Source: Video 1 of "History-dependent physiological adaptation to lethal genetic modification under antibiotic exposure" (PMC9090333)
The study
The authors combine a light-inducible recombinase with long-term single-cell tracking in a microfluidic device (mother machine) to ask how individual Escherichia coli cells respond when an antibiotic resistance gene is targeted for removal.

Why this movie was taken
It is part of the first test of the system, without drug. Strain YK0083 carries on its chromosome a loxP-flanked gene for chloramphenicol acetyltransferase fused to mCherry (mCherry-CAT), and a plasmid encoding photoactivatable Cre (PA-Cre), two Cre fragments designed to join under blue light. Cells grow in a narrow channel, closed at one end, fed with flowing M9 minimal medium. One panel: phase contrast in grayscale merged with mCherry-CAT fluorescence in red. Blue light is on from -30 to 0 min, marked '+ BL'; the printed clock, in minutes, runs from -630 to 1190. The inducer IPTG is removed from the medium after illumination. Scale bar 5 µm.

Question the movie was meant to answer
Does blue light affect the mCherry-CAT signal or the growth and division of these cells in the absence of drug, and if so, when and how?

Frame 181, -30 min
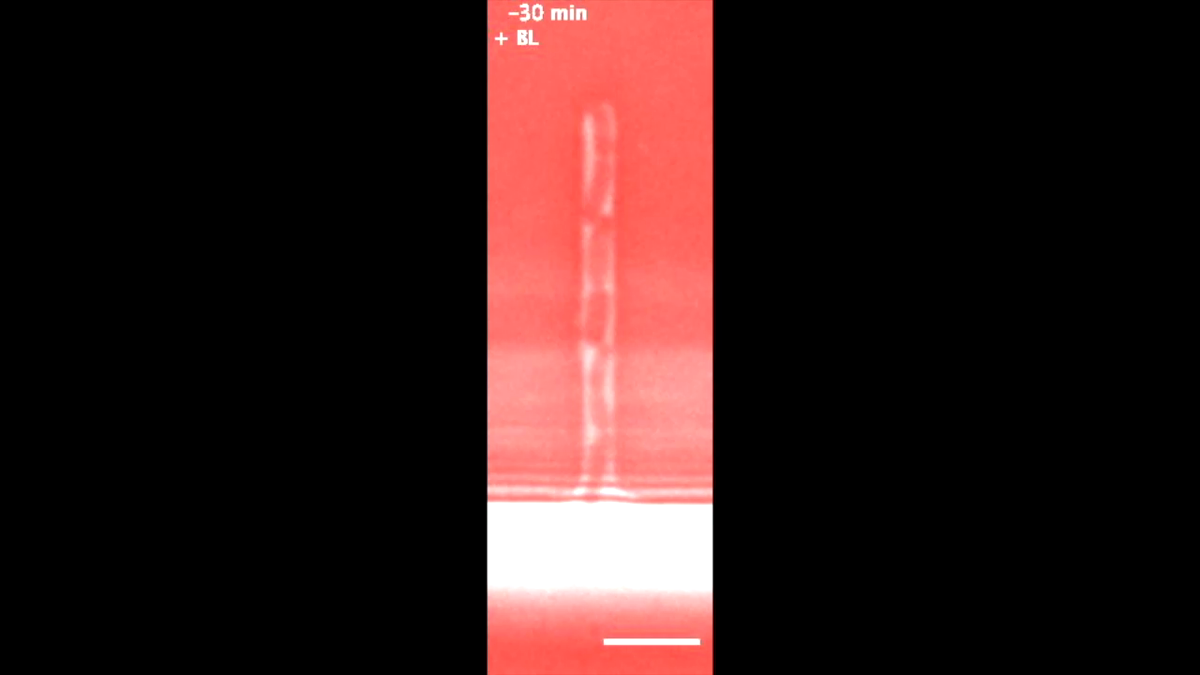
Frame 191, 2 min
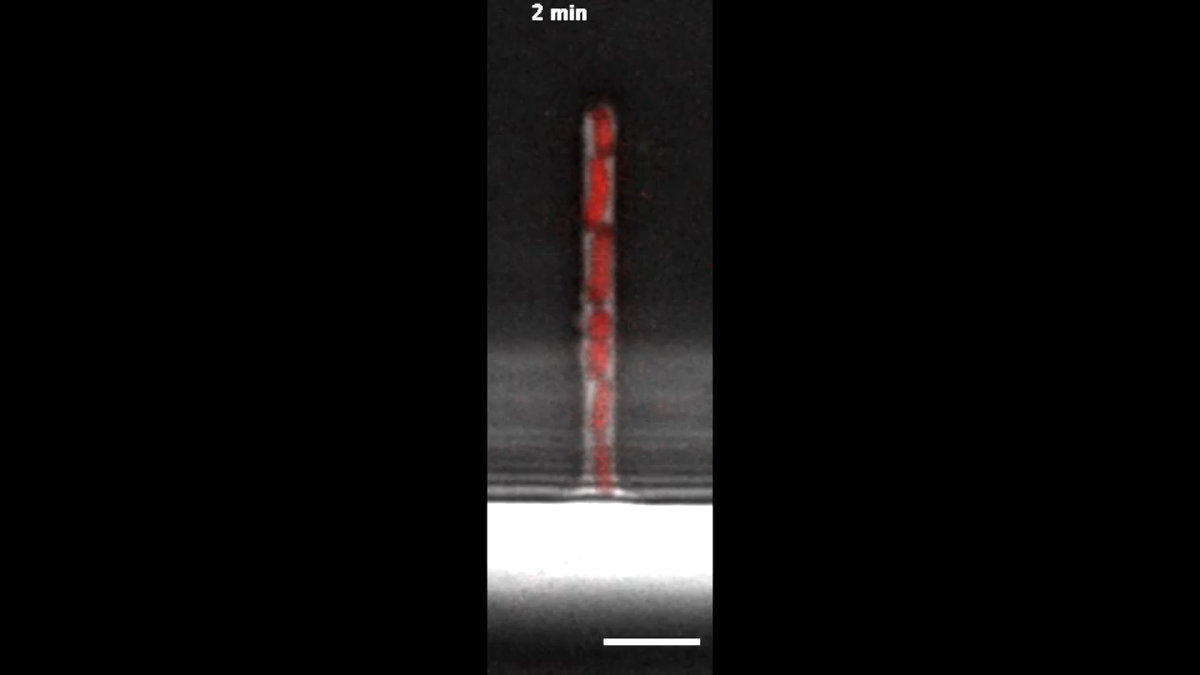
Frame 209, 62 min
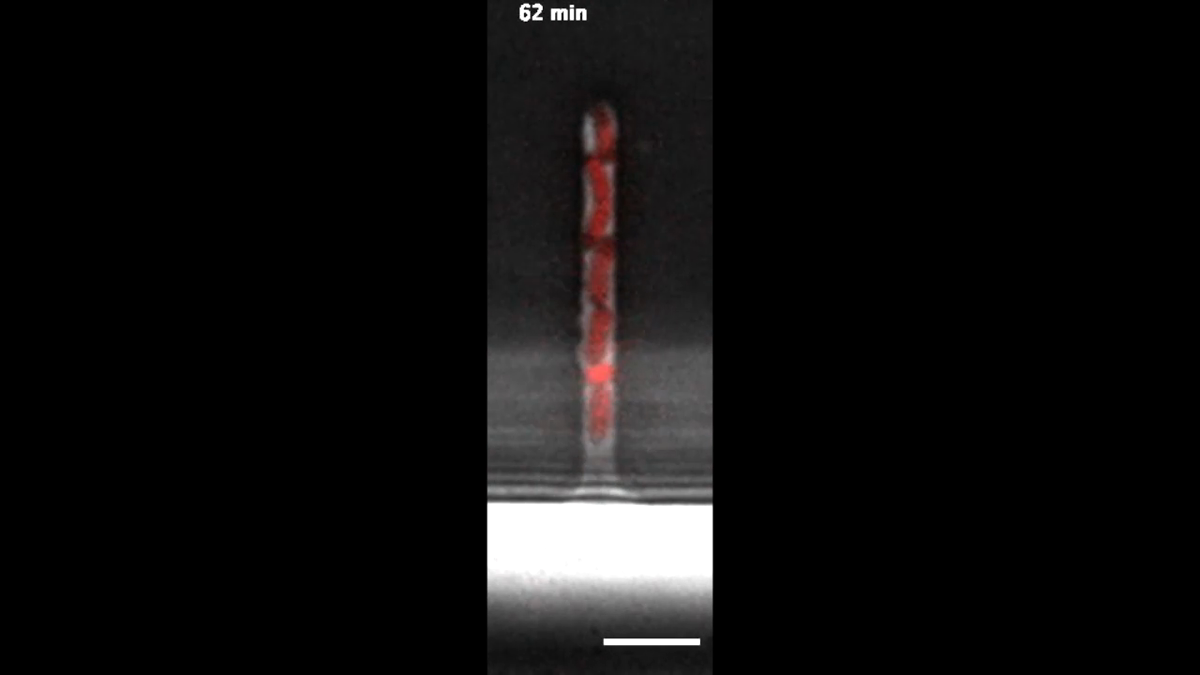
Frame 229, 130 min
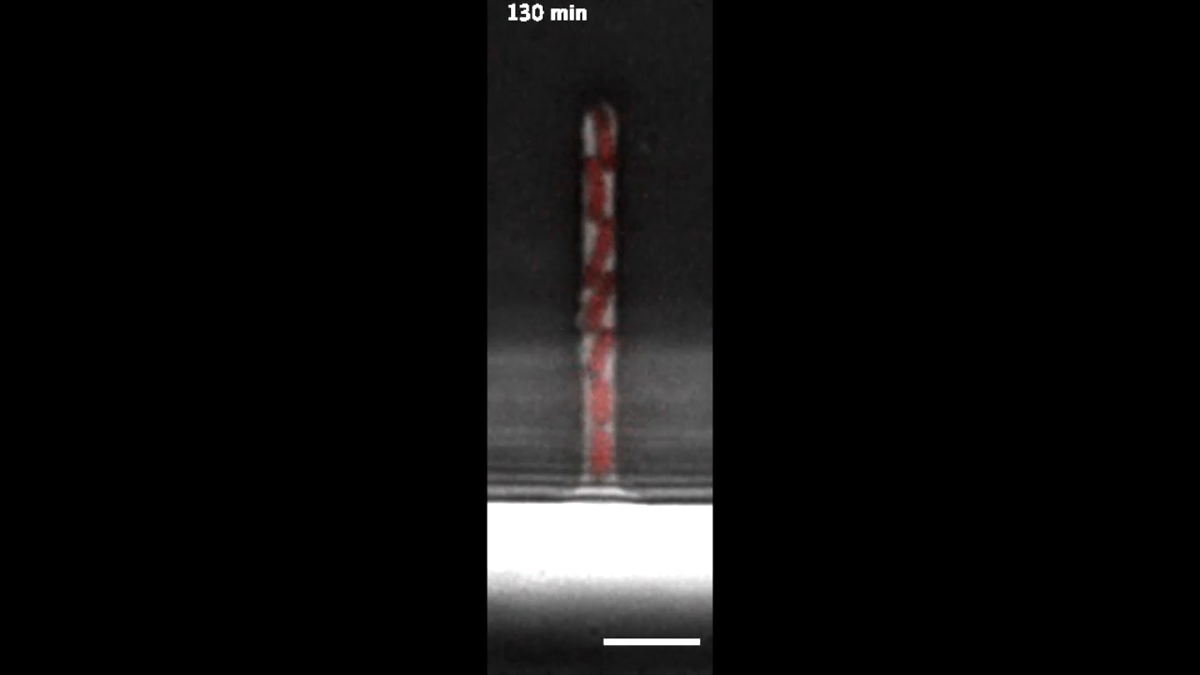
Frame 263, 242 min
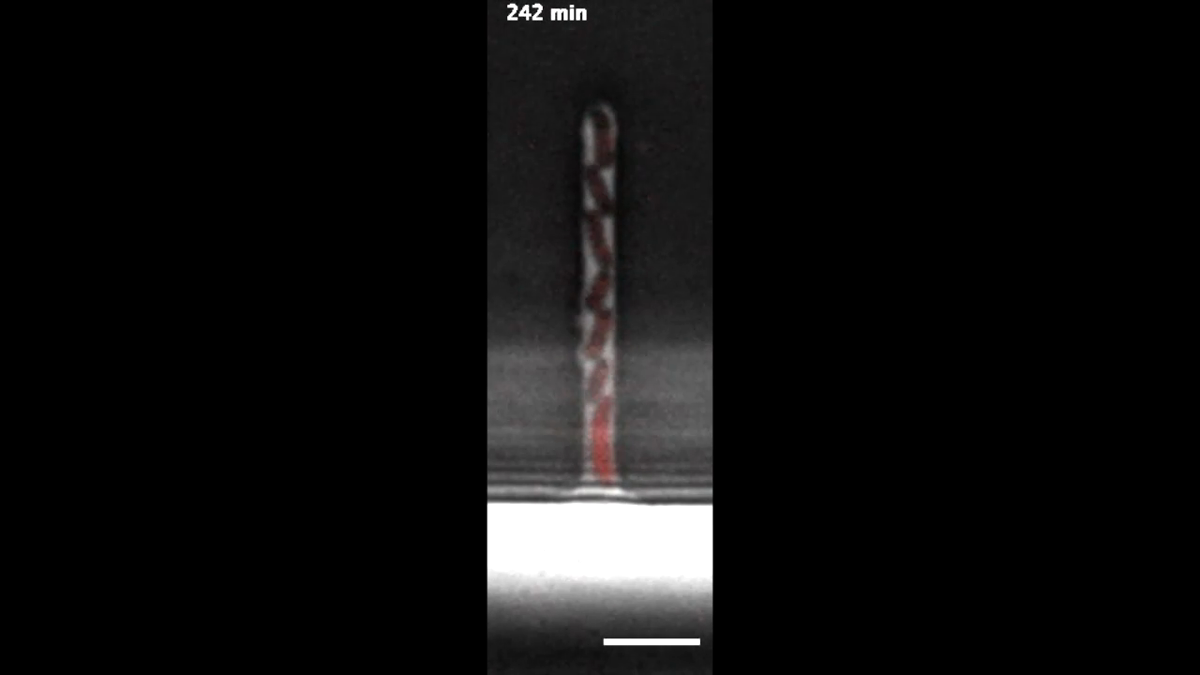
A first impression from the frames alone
MCherry-CAT disappears faster than the founder's growth can dilute it. Seen: between 2 and 98 min the founder lengthens only about a tenth but loses about 40% of its displayed signal. The mismatch continues over the longer window. Using the lengths in the notes (2.2 to 3.6 µm, division, then about 1.8 to nearly 3 µm), volume grew about 2.7-fold by 242 min, which predicts about 37% remaining, yet under a fifth is seen. Signal just before and just after the light was similar, so blue light did not itself bleach the reporter. Known: excision stops synthesis but does not destroy protein already made. Inference: the fusion may be turned over or bleached by repeated imaging at a rate that synthesis masked before excision. Resistance protein would then run out sooner than generation counting predicts, which matters for how long cells stay phenotypically resistant. Nonlinear display scaling could mimic part of this.

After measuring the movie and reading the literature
Resistance marker fades faster than slow growth dilutes
In 2 of 2 bacterial lineages measured in one channel, the displayed red signal fell faster after gene removal than growth alone would dilute it; bleaching by repeated imaging or display scaling can explain this, and the paper's averaged data show no such excess.

What is missing comes first: raw intensities, varied exposure intervals and a synthesis block are not available, so the cause is untested, and a display-linearity check was inconclusive.

Once a gene is excised, a stable protein should only be diluted: total fluorescence in a lineage stays flat while concentration falls. The first reader noticed that the founder at the closed end fades faster than it grows.

In displayed pixels this holds in 2 of 2 lineages measured, both in one channel. Between 2 and 98 min the founder lengthens about 10% while signal per length falls 44% and total red 38%. Total red is the better test, because cells lie oblique and straighten suddenly, so axial length underestimates growth. Before its division near frame 242 the founder loses nothing by partition, yet total red falls at 0.27/h. The neighbouring lineage, with its own division included, falls at 0.22/h although it elongates twice as fast. Neither rate depends on strip width, background or landmark position. Before the light the summed total rises, and focus is stable. The reader's 2.7-fold growth is too high; I find about 1.85- to 2-fold.

Display scaling is the main caution. Gamma 1.5 cuts the losses to 0.14 and 0.07/h, and gamma 2 nearly abolishes them. When the founder stretches suddenly, a correct scale should conserve total red; gamma 1 to 1.5 all pass within error, and only gamma 2 is disfavoured.

The likeliest cause, at about 50%, is photobleaching: mCherry was imaged for 500 ms every 2 min, so under 1% bleached per exposure would suffice. Display scaling is about 30%. Proteolysis of the fusion would look the same as bleaching; I give it about 7%.

The paper limits any wider claim. Figure 1D plots deleted lineages against a dilution line and they lie slightly above it. At 3 h without drug the median signal has fallen from about 63 to 14, 0.50/h, against median elongation near 0.58/h. Concentration loss in this channel, 0.41-0.48/h, is no faster; what is unusual is slow growth. So in hours the marker does not run out early. Late excision or residual synthesis could mask bleaching in pooled data, which I infer but cannot show.

Video 2, the only other movie opened, could not resolve single-cell totals and gives no support. Keyword searches of the paper found no bleaching correction. This is probably an imaging effect in one slow channel, useful as a caution when fluorescence stands in for remaining resistance protein.

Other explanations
1. Display mapping (nonlinear scaling or lower clip), ~30% as main cause. For: gamma 1.5-2 removes most of the excess, gamma 1.25-1.5 passes the stretch test about as well as linear, and late background is clipped at zero. Against: gamma 2, needed to abolish it, is disfavoured at ~2.5 standard errors; displayed signal left at 3 h (~0.24-0.26) resembles the population ratio (~0.22), though one channel need not equal the median.

2. Turnover or cleavage of mCherry-CAT, ~7%. For: also a growth-independent loss. Against: nothing in the movie separates it from bleaching; negligible degradation of bacterial enzymes is assumed in PMC7307788; the population curve does not fall below dilution. Untested (needs a blot or synthesis block).

3. Geometry and stray light, ~10%. For: jumps on release at frames 232 and 261; length growth underestimated. Against: totals are insensitive to strip, local background and landmarks, and the step at 232 is within error of zero on a linear scale.

4. Loss of focus or excitation, ~3%. Against: phase sharpness stable. Some cells near the mouth stay brighter (up to ~70 at 238 min versus ~18 proximally), but their lineage is unknown.

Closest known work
Nearest: PMC9090333 (opened), the source: same strain and experiment; pooled decay agrees with dilution. Left over here: a per-lineage total in 2 lineages of one channel that falls, probably for imaging reasons; nothing biologically new is established.
PMC10262074 (opened, keyword passages): the PA-Cre protocol; the passages returned concern batch and colony fluorescence.
PMC7307788 (opened, keyword passages): models delay by dilution assuming negligible degradation.
PMC5839593 (opened, keyword passages): 3-4 generation phenotypic delay from effective polyploidy; new mutations, not reporter loss.
PMC13034455 (opened, keyword passages): mCherry photobleaching photophysics at kW/cm2 intensities.
PMC7871415 (not opened; abstract): bleaching in time-lapse imaging is widely known.

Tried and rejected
- Stretch test of display linearity: a first before/after version favoured gamma 1; with the trend fitted it cannot tell gamma 1 from 1.5, so I withdraw it as support for linearity.
- Defocus: sharpness unchanged.
- Stray light or landmark error: rates unchanged.
- Repeated frames: every sixth is a duplicate; removed.
- Gamma from cross-section width: uninformative.
- Pre-light bleaching transient: none clean; founder signal rises and fluctuates.
- Pre-light tracking of founder and cell 2 separately: confounded by a division and landmark change near -90 min; only the sum is usable.
- Third lineage and distal bright cells: not trackable.
- Video 2 mass balance: cells not resolvable.

